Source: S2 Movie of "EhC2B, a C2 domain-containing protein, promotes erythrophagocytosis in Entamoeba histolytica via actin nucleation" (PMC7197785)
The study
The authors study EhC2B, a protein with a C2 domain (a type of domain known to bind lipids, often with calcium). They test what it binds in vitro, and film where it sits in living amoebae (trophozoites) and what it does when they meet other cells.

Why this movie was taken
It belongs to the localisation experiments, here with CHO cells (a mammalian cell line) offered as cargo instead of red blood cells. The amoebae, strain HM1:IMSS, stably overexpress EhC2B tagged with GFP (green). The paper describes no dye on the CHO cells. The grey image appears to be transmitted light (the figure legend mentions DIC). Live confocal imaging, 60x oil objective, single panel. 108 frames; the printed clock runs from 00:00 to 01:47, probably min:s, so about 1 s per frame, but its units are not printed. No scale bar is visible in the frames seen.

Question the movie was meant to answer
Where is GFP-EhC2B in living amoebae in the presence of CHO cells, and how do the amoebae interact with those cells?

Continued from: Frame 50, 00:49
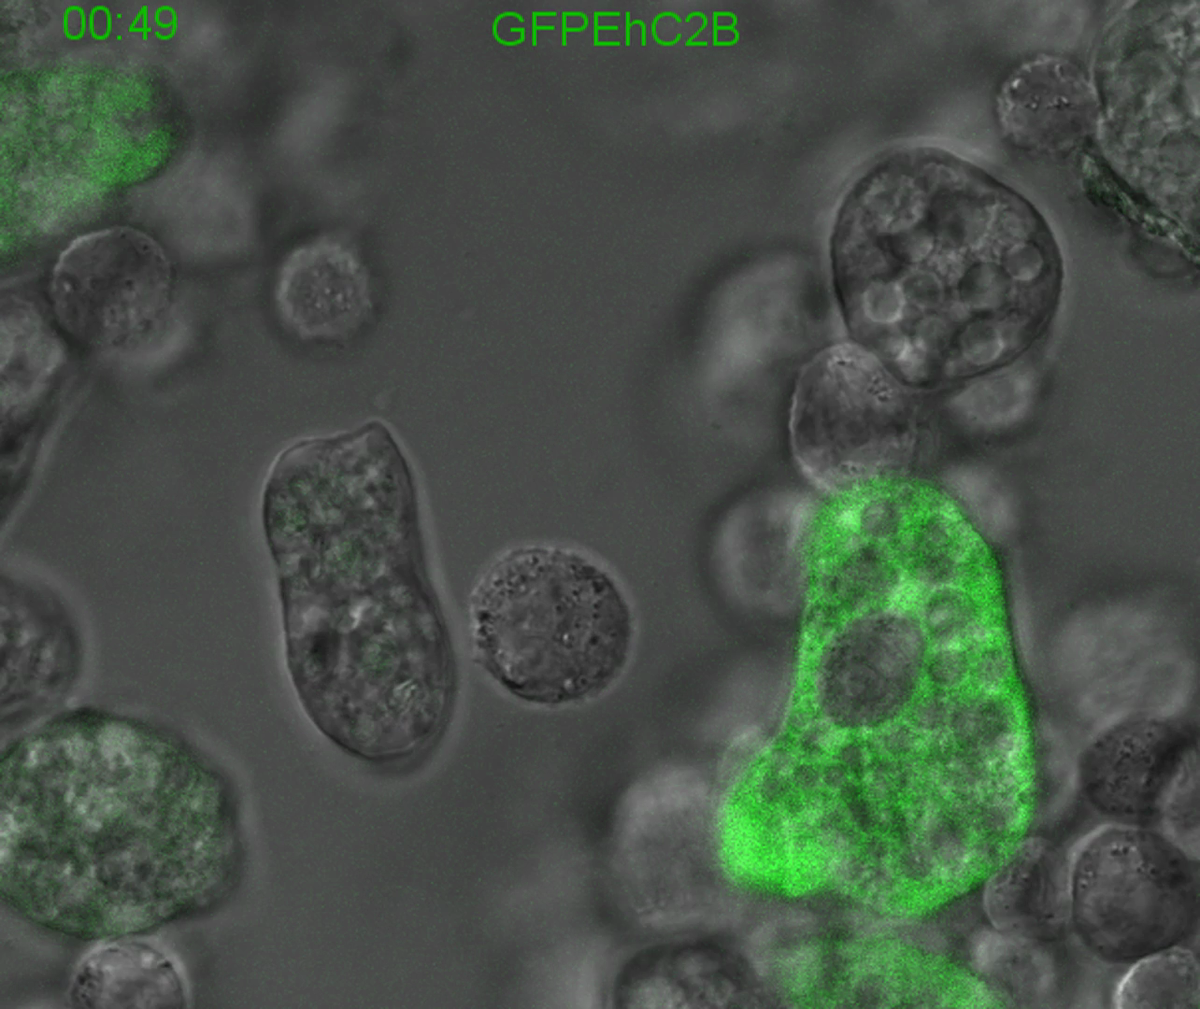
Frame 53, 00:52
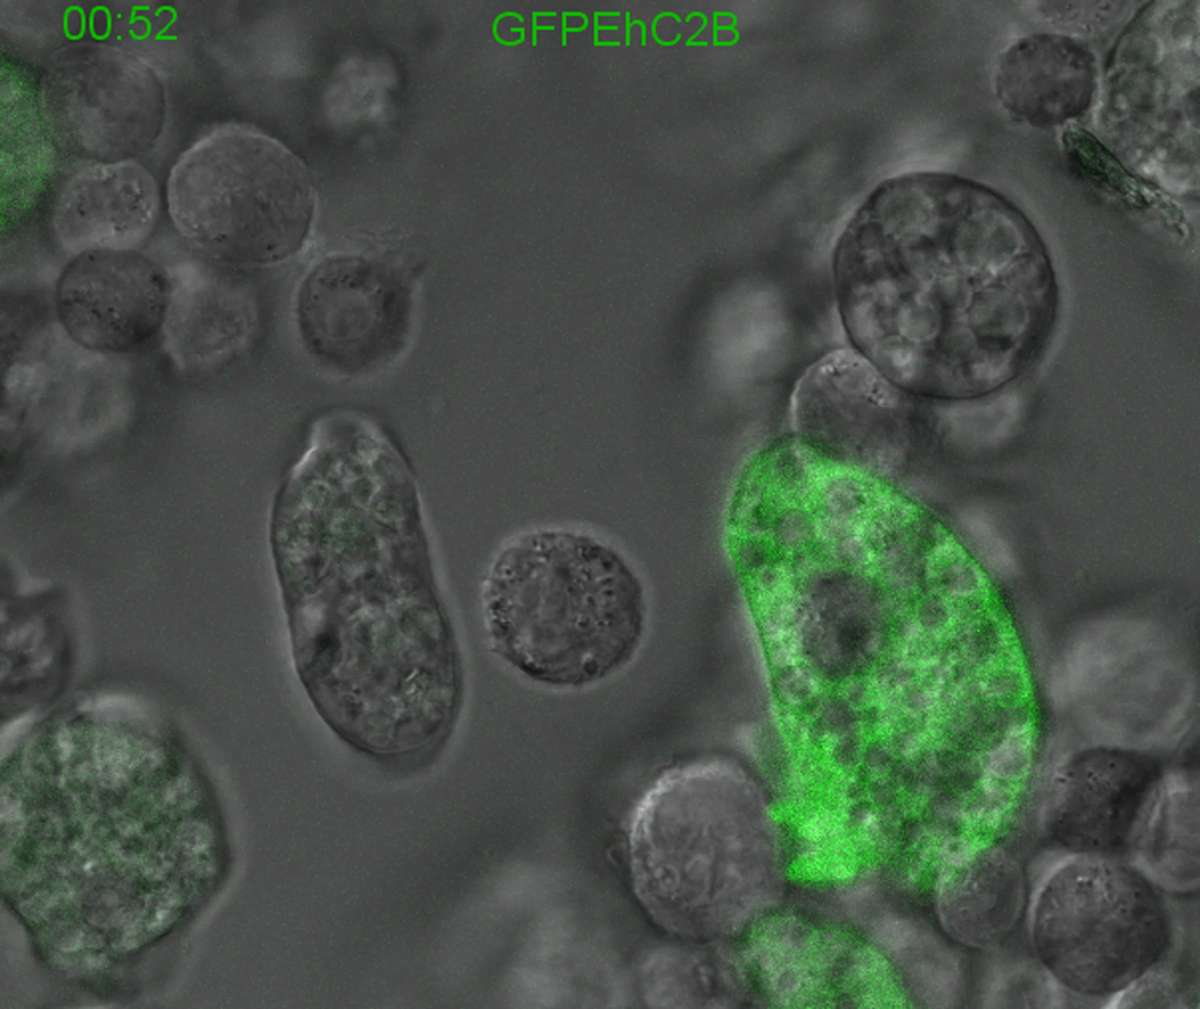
The central trophozoite turns its front to pass the CHO-like cell it was pressing against rather than engulf it. The leading lobe swings toward that cell's free side, bending the body into a crescent by 00:52, and vacuoles stream in behind it. GFP-EhC2B forms no concentrated patch where the two cells touch, and no arms rise.

The rear narrows and crumples again from 00:51 into a small, jagged, GFP-EhC2B-rich patch, probably through renewed actomyosin contraction of a uroid. It stayed bright both smooth and wrinkled, so visible folding alone cannot explain the signal; dense cytoplasm or membrane recruitment both remain possible. The large neighbour, sharp again beside it, is whole and still touching. It shifts slightly, but so does a round cell that the amoeba is not touching, so drag is not shown in these seconds.

The oval body looks narrower with a dark centre by 00:52. Rearranged contents, tilting or a new focal plane are likelier than digestion in a few seconds; it still lacks a distinct GFP-EhC2B rim.

The dim elongated amoeba raises a small, clear, bleb-like tip without obvious enrichment.

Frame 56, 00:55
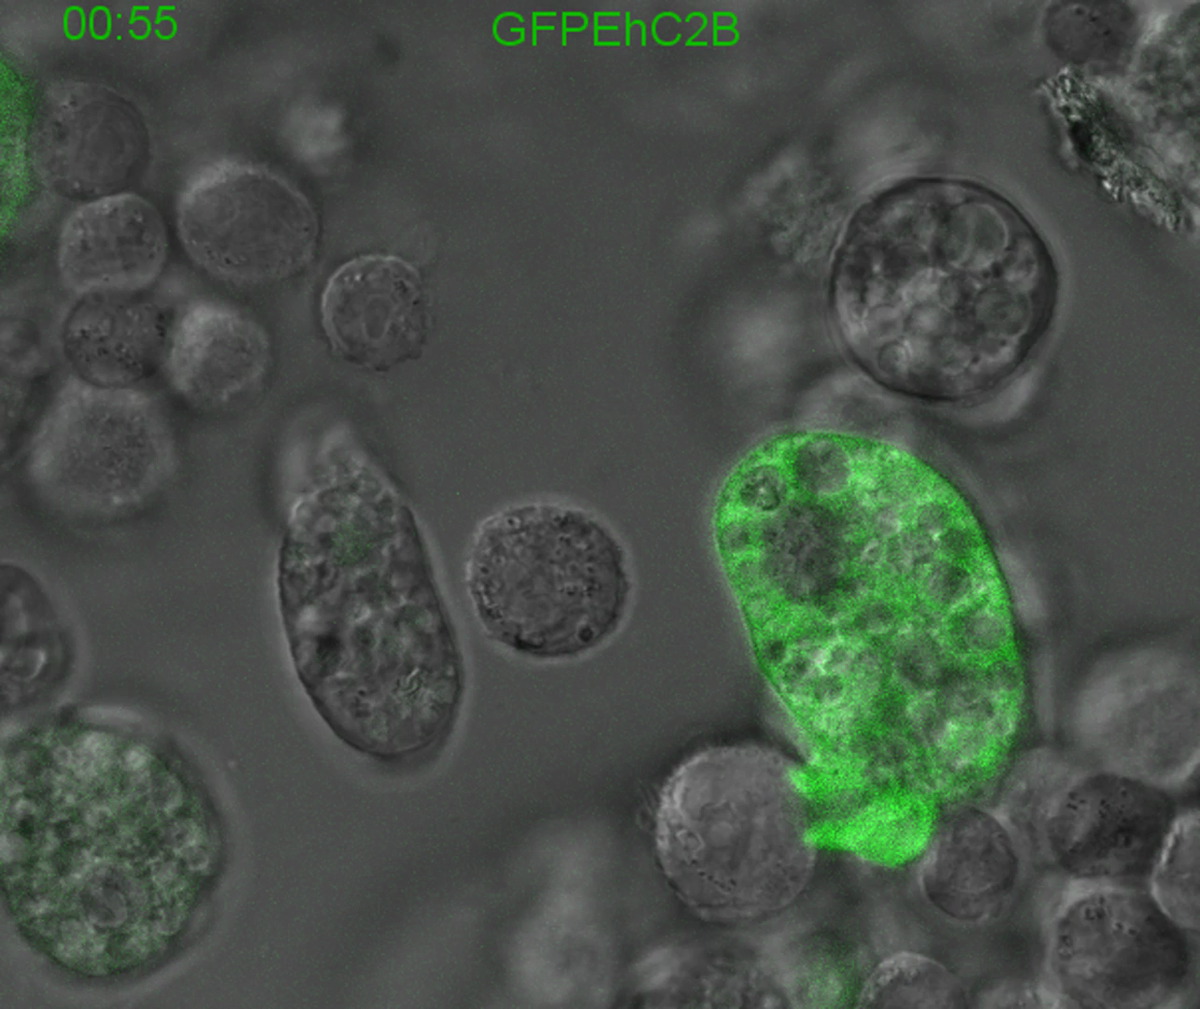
The central trophozoite stops advancing and gathers its rear into a tighter, GFP-EhC2B-rich knob, with two points reaching the large neighbour beside it. The notch between the points deepens by 00:55 while that cell stays pressed to the rear, so the points are probably adhesive tethers stretched by a contracting uroid. Paired cup arms would look similar, as at the first feeding site, but no prey strip enters the gap and the cell keeps its round outline. Fine hair-like processes on that outline suggest a mammalian cell, probably CHO.

The front relaxes from a crescent into a smooth oval with vacuoles close beneath its edge, consistent with a pause in pressure-driven flow. The oval body moves forward and loses its dark centre, favouring shifting contents or focus over digestion; it still has no distinct GFP-EhC2B rim.

A low-expressing amoeba far from the central one shows a wrinkled end with faint GFP, which supports uroid-associated signal without a cup, although crowded folds could produce it. The elongated amoeba's clear tip enlarges but blurs, so any enrichment there is hard to judge.

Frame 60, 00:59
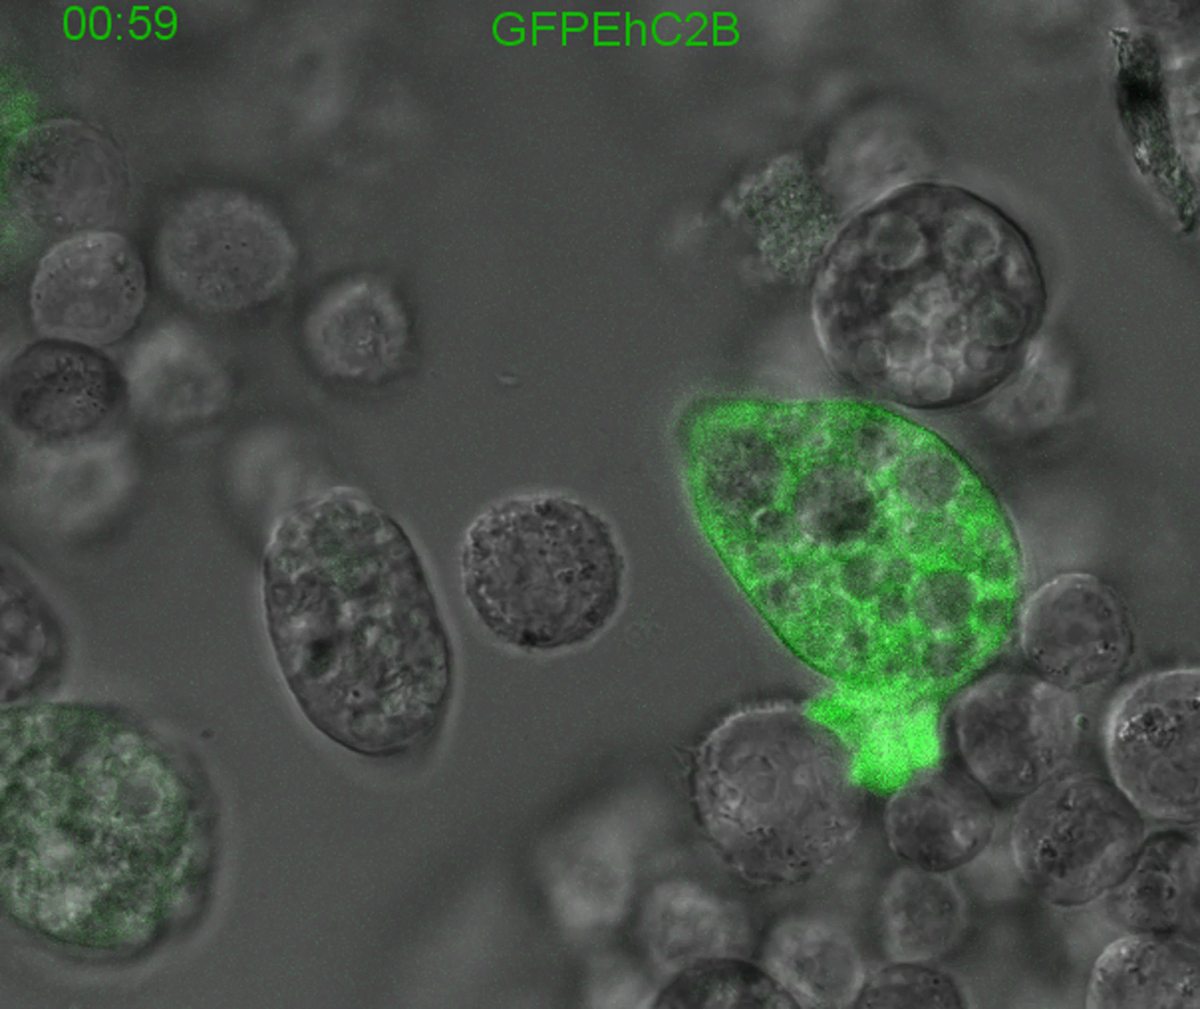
The central trophozoite resumes crawling and drags its uroid behind it, favouring the tether reading over paired cup arms. From 00:56 the notch between the two points breaks into several short spikes, and by 00:59 the rear is a jagged plug behind a sharp neck, with no prey enclosed. The large neighbour against it moves with the amoeba, several times farther than a round cell nearby that the amoeba does not touch, so it is probably being towed; it stays whole. GFP-EhC2B is brightest across the whole plug rather than along its edges, which suits dense, vacuole-free cytoplasm or unresolved membrane folds, probably gathered by actomyosin contraction.

The front broadens into a vacuole-poor, GFP-EhC2B-rich margin by 00:58, then draws into a corner as it passes the vacuolated cell without forming a cup.

Two large granular bodies are now visible. The one nearer the front can be followed step by step from the oval body present since 00:20. The one nearer the middle, sharpening from 00:56 with dark granules, is probably the older vacuole. Neither has a distinct GFP-EhC2B rim.

The elongated amoeba shortens and its clear tip fades, probably through retraction or defocus.

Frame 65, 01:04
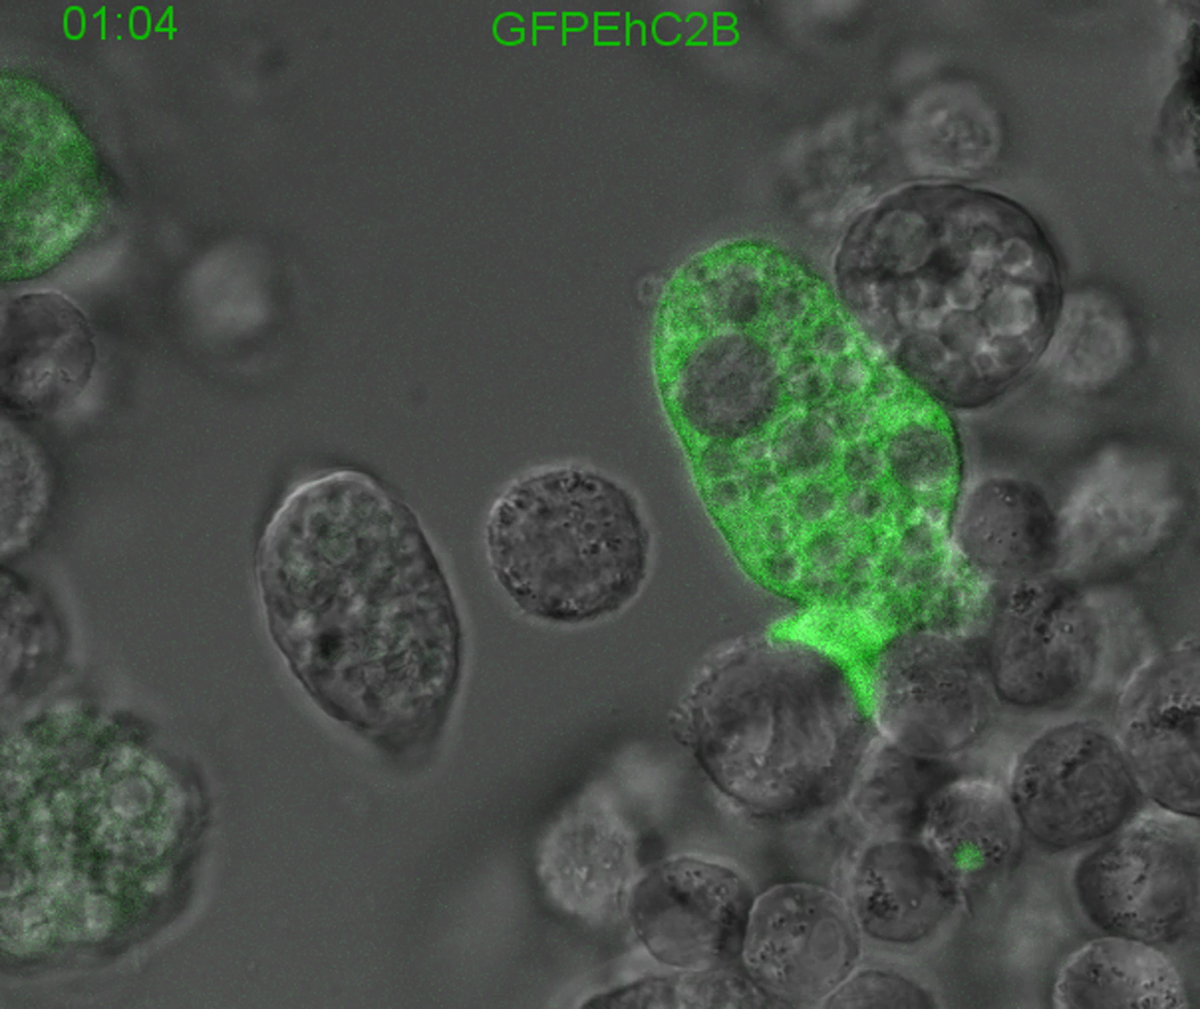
The central trophozoite surges forward again while its uroid stays anchored among the CHO-like cells. A narrow cone rises beside the vacuolated cell at 01:01 and swells into a blunt lobe by 01:02, then extends more slowly. Vacuoles fill it, and one larger granular compartment apparently slides into it too, as pressure-driven flow would predict. The flank bends around the vacuolated cell without forming arms.

At the rear, the jagged plug draws out into a GFP-EhC2B-rich wedge with a thin spike between the large neighbour and a smaller cell. Several adjoining cells shift the way the amoeba crawls, which supports adhesive towing. The bright wedge still encloses no cargo.

A second, fuzzy rear margin touching nearby cells is clearly dimmer. Contact alone therefore does not concentrate GFP-EhC2B, although this edge may lie out of focus.

From about 01:02, a small GFP-positive spot sits on a cluster cell away from the body. It could be shed amoebic material or another process crossing the focal plane. The large granular compartment still lacks a distinct GFP-EhC2B rim.

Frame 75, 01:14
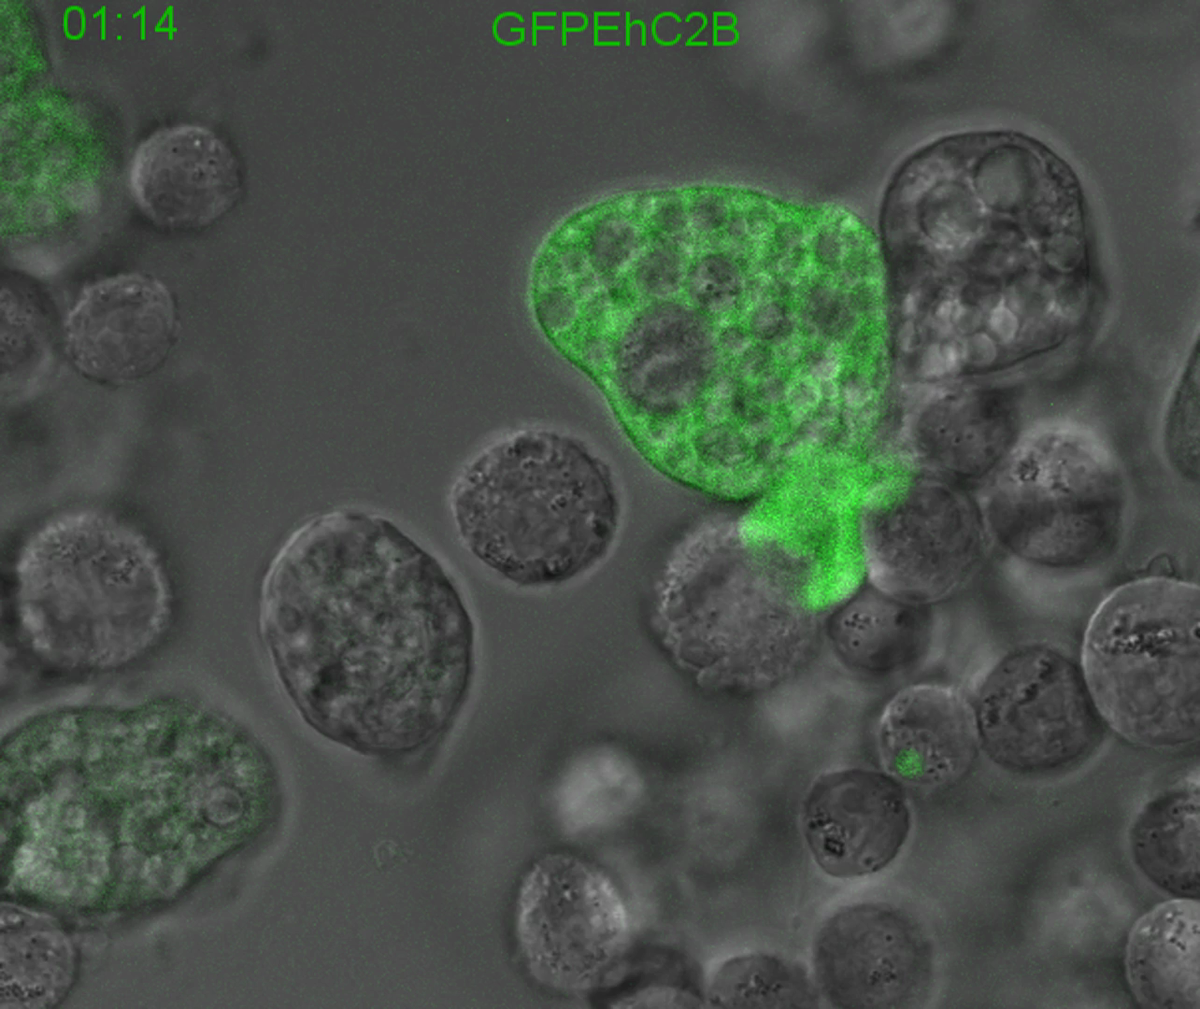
The central trophozoite now builds what looks like a second cup at the rear it had been dragging. The wedge splits by 01:06 into two arms straddling the large neighbour. They lengthen through 01:09 around a GFP-poor strip continuous with that cell, then appear to ring it at 01:11–01:12, much as at the first bite. I was too quick to call this rear only a towing uroid: the same grip can apparently support attempted trogocytosis. The neighbour, round, ruffled and in contact since 00:16, is probably a CHO cell.

By 01:14 the ring has lost its form, with one gap facing the prey again. Closure is therefore unproven; the cup may have slipped, or the focal plane moved. GFP-EhC2B in the arms is about 1.3–1.5 times the brightest cytoplasm elsewhere, but the wedge was about as bright before it split, so turning into a cup brings no clear extra recruitment.

The oval body shows an inner ring from about 01:05, resembling a nucleus with its karyosome, though structured prey is possible. Meanwhile the body shortens and broadens, its front turning aside, perhaps braked by the grip. The distant GFP spot travels with its cluster cell, suggesting attached or internalised amoebic material.

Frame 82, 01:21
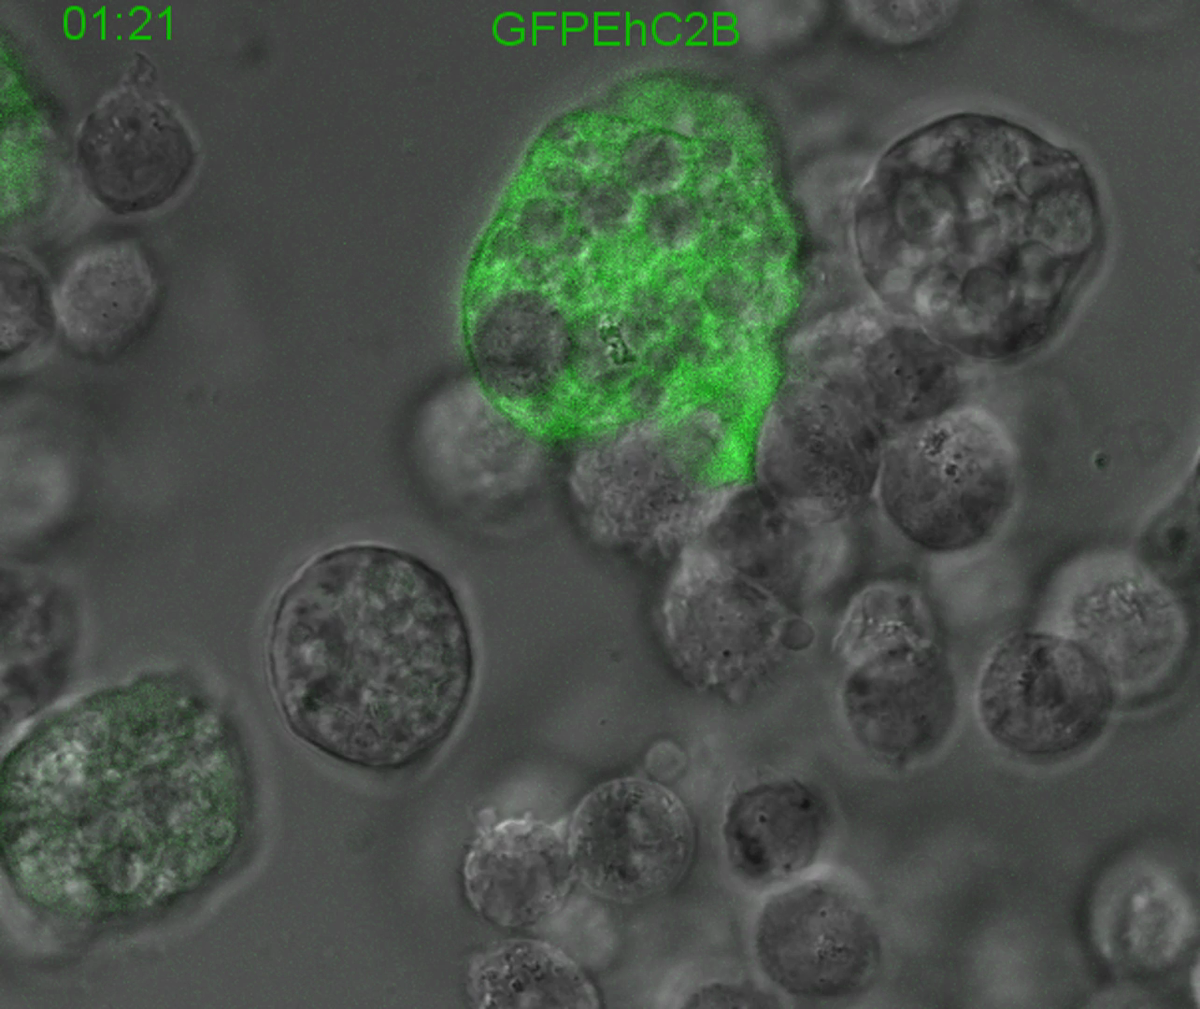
The central trophozoite keeps its grip on the large neighbour but does not complete the bite. The broken ring collapses into one compact hook by 01:16, which confirms that the 01:11–01:12 ring was not a lasting closure. The hook then thins into a single arm, and by 01:21 a rounded, GFP-poor piece continuous with the neighbour sits between arm and body. This could be a fresh trogocytic bite, or simply overlap. GFP-EhC2B in the vacuole-free arm holds at about 1.45 times the brightest cytoplasm elsewhere until 01:19, then weakens to about 1.25 by 01:21.

The amoeba meanwhile seems to search for a direction, probably while anchored: one lobe swells by 01:16, a second sideways by 01:18, then both give way to a vacuole-poor front. The oval body is carried toward the margin, still without a GFP-EhC2B rim.

The gripped neighbour moves by roughly its own width toward the retreating body, while cells the amoeba does not touch move little or in other directions. It is therefore probably hauled along by the arm rather than drifting. The distant GFP spot disappears as the focal plane shifts.

